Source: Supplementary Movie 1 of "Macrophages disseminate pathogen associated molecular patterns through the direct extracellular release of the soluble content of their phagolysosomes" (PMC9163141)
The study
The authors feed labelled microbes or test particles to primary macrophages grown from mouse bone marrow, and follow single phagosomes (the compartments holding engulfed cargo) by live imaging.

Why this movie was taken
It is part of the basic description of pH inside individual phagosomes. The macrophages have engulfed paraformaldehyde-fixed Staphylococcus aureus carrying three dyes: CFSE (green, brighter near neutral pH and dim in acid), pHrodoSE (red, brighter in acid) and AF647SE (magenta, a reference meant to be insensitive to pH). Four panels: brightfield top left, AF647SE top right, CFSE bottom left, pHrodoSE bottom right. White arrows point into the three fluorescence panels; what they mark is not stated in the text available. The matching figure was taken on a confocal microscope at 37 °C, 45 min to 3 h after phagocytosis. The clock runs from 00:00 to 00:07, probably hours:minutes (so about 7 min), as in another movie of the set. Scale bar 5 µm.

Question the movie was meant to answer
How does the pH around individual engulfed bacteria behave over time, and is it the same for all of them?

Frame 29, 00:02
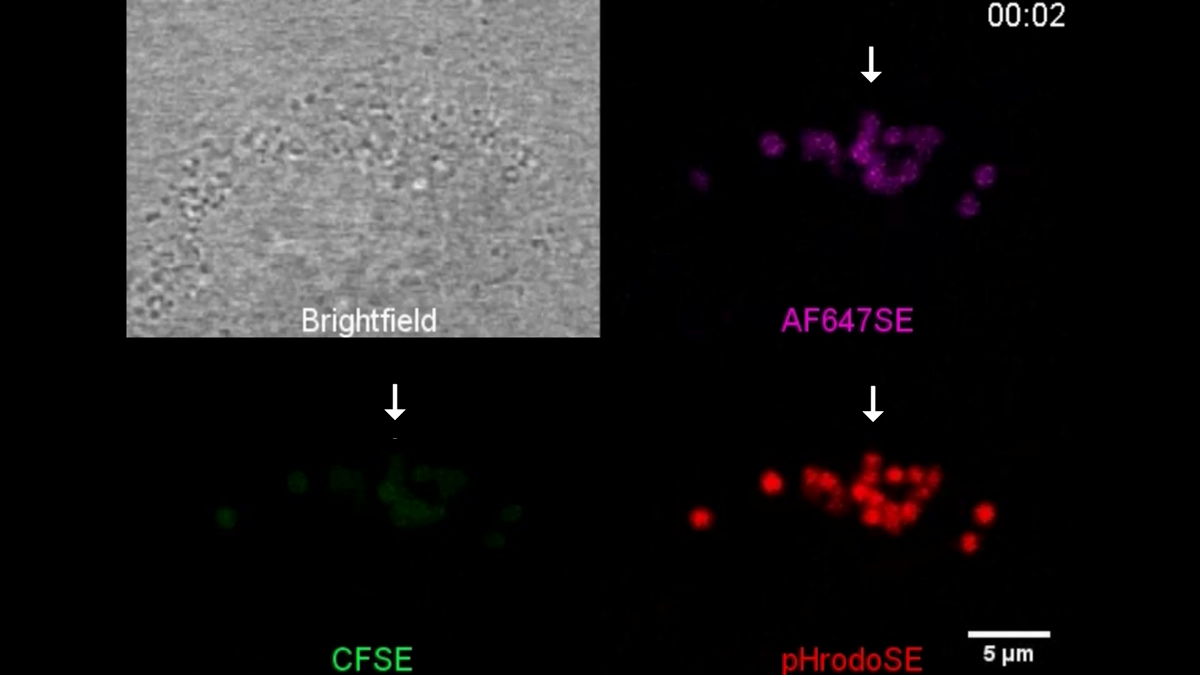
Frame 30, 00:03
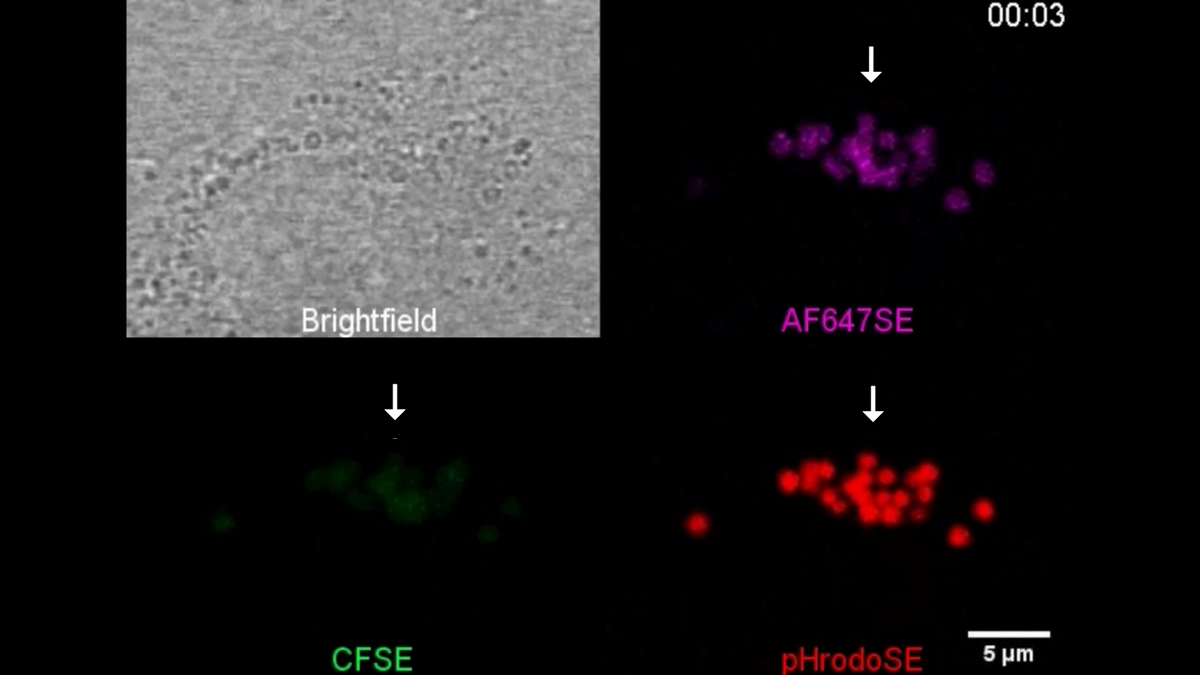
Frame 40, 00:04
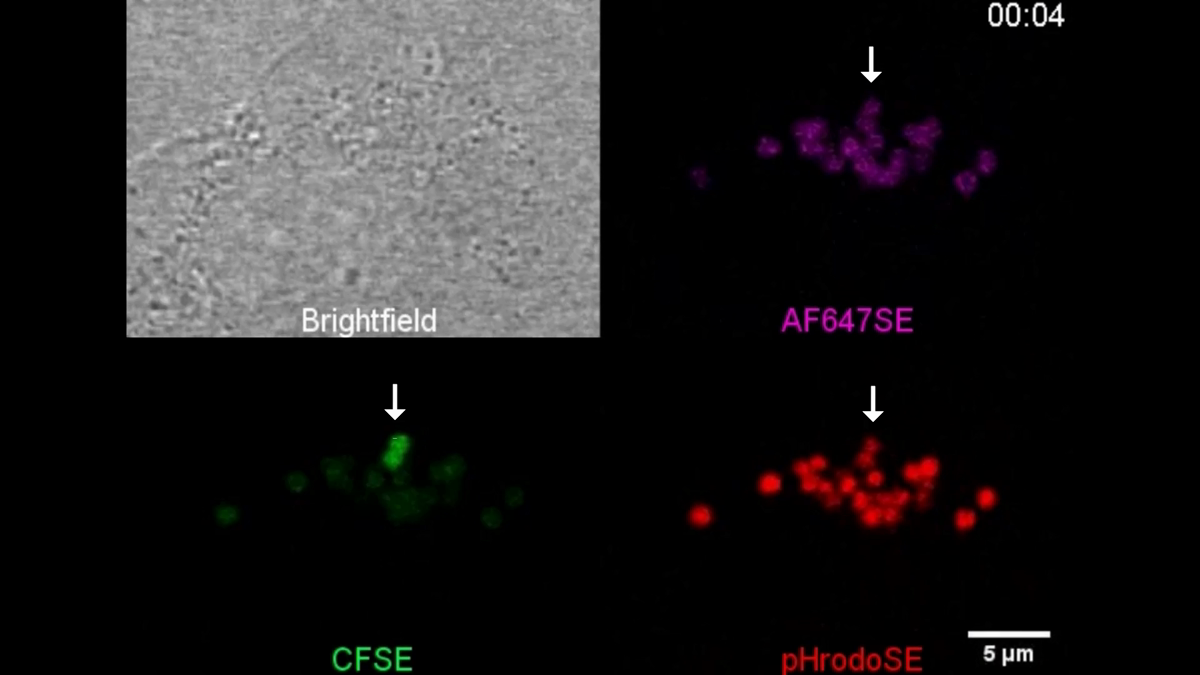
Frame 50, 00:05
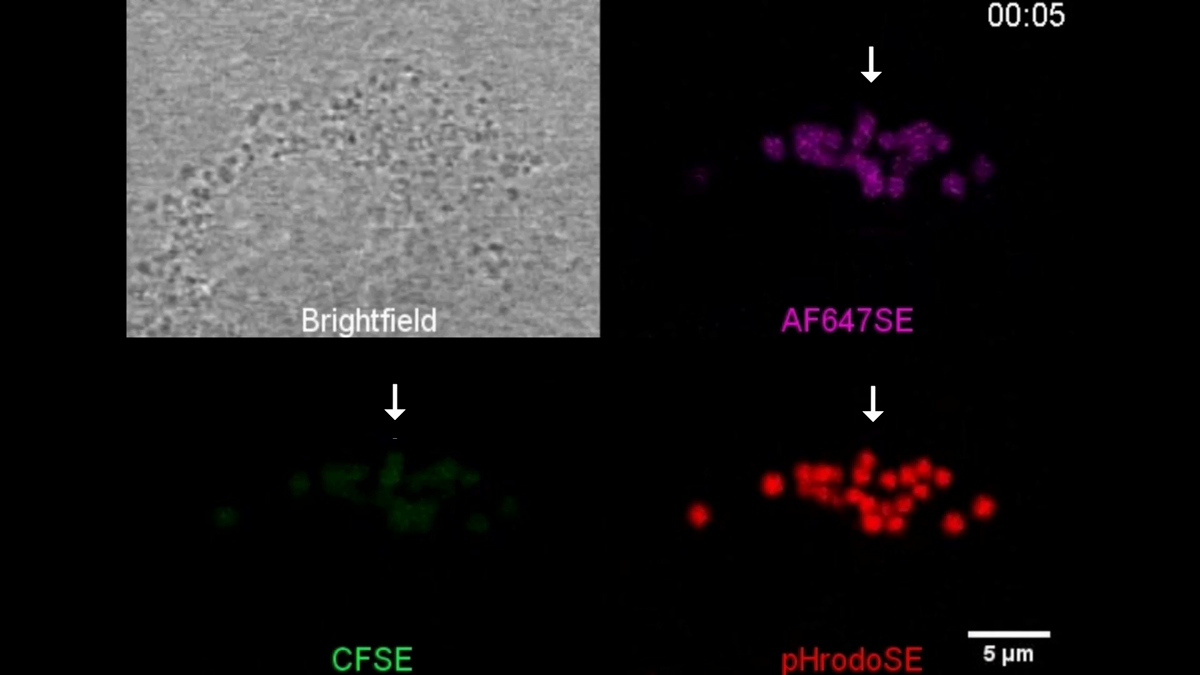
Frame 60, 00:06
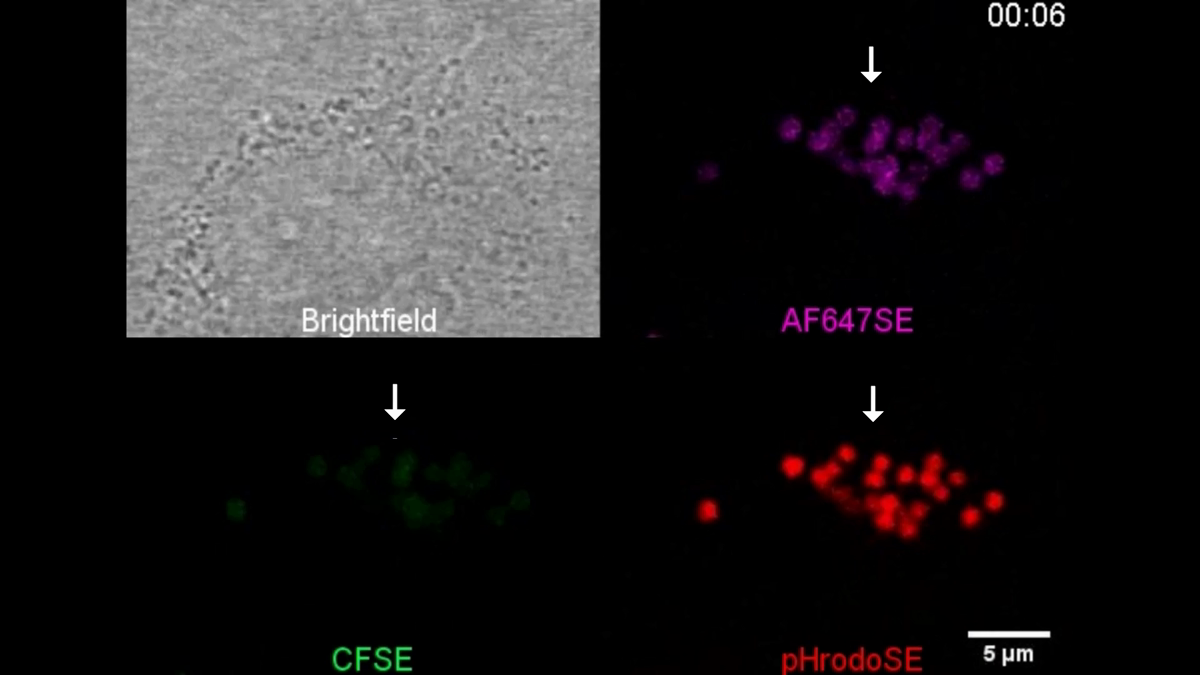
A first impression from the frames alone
A local phagosome suddenly loses acid while neighbours about 1 µm away do not. Seen: at 00:04 CFSE on this column is about six times brighter than at 00:03, while AF647SE on it dims. Nearby cocci stay faint in CFSE. Known: CFSE brightens as acid is lost, and leaving focus dims a dye. Inference: this compartment transiently lost much of its proton gradient. The sharp boundary argues against a wave of cytosolic change and for a fault in one membrane, one pump set or one fusion event. Fixed bacteria cannot cause it actively. A brief leak or opening is my preferred cause, but the movie does not identify it.

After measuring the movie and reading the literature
One engulfed bacterial pair briefly loses acid
In one image of a macrophage full of dead bacteria, the acid-sensitive green dye on two touching bacteria rises about sixfold and is back near baseline a minute later while bacteria just over 1 µm away barely change, which is the very event the paper made this movie to show.

Macrophages acidify the compartments that hold engulfed microbes. Here dead bacteria carry a green dye that brightens as acid is lost, a red dye that brightens in acid, and a reference dye.

What was not tested comes first. The movie has one focal plane, one image per minute, no pH calibration, and no tracer to show what opened the compartment. The size of the pH change and its cause therefore cannot be read from it.

What is seen is one event: 2 of 20 cocci, in 1 of 8 exposures, in one cell. Their green signal is about 135, against typical values of 16-24 in this and the adjacent minutes. Their green-to-red ratio is about 1.0; the other 18 cocci in that image are at or below 0.21, and 125 measurements at the other seven times never exceed 0.17. The nearest unaffected coccus is about 1.2 µm away. One minute later the column is back near baseline.

Several measurements are less friendly. The pair's red signal is low, but after correction by the reference dye it is the lowest of 20 in one coccus and ordinary (8th of 20) in the other. Four of four isolated cocci are also 1.3-1.7 times greener in that image, small beside sixfold but unexplained. In Movie 2 one yeast flashes green and recovers, yet its corrected red does not fall. In Movie 3, four of six tracked beads lose green product at separate times with a fall in red while others hold, but I did not see the red return.

A local, brief rise in pH remains the best reading, at 87%. A less acidified pair drifting through focus (9%) or an artefact (4%) is not excluded. The first reader's preferred cause, a brief leak or opening, fits but is untested here. In separate bead experiments the paper shows tracer loss, entry of outside substrate and no entry of cytosolic protein, and argues for brief fusion with the plasma membrane, eructophagy. It also says instability with repair is likely the cause of some events. I give eructophagy 58% and leak with repair 22% for this pair.

None of this is new. The arrows mark this pair; Fig. 1a prints this cell at these times and plots all three dyes, and the text and legend state the result. The nearest independent paper I opened, Westman 2018, recorded repeated 'pH flashes' in single Candida phagosomes and blamed tears. Nothing biological is left over, so the value to this scan is low.

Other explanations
1) Membrane tear or proton leak with repair, 22%. For: 'pH flashes' in Candida phagosomes; conceded by the authors for some events. Against: cargo is fixed and cannot grow; the GFP tests speak against rupture in the bead events shown. Not separable here. 2) Pump stall or transient channel opening, 7%. For: same dye change. Against: nothing specific; inferred to be too slow or too small for a sixfold change that is gone in a minute. 3) A different, less acidified pair passing through the focal plane, 9%. For: one plane, 1 min steps, rearranging cells, pair 0.5-0.9 µm further out than the column before and after, individual cocci not tracked, corrected red ordinary in 1 of 2 cocci. Against: cocci occupy the column before and after; sharpness of the frame is within range; the paper's trace keeps AF647SE flat. 4) Detector, display or encoding artefact, 4%. For: mild green rise in 4 of 4 isolated cocci; red barely moves after correction. Against: sixfold and local; same image in Fig. 1a; similar green flash in Movie 2.

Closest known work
PMC9163141 (source, opened): same event in the same cell, plotted and named. What is left: only the measured 1.2-1.6 µm distance to unaffected neighbours, and that the red fall is weak after reference correction; neither is a biological finding. PMC6134096 (Westman 2018, opened in passages): nearest independent result; 'pH flashes' of single Candida phagosomes at 5 s sampling, up to 6 each; same brief local loss and recovery; differs in live growing hyphae, RAW cells, tears as proposed cause. PMC9302974 (opened in passages): Cryptococcus and bead phagosome acidification differing between phagosomes; no brief flash found in the passages read. PMC9538179 (abstract only): Cryptococcus phagosomal pH imaging.

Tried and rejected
Repeated frames: 8 exposures only, so the flash has one independent time point. Saturation: none in the flash frame. Focus: reference sharpness 0.0223, within 0.0159-0.0238. Bleaching: cannot raise CFSE and reverse. My earlier statement that red independently confirms the change was narrowed after dividing by AF647SE and ranking. Movie 2 was first measured with arrow pixels included, which hid the baseline; redone without them; the registered red reading there is the negative result given above, with registration of green to red at r = 0.83. In Movie 3 seven of 13 seeds in a check were static label text and are excluded; the failure of pHrodo to recover may reflect green bleed-through or the display, untested. Individual cocci in the crowded centre were not tracked across minutes. Not possible here: z-stack, calibration, raw data.

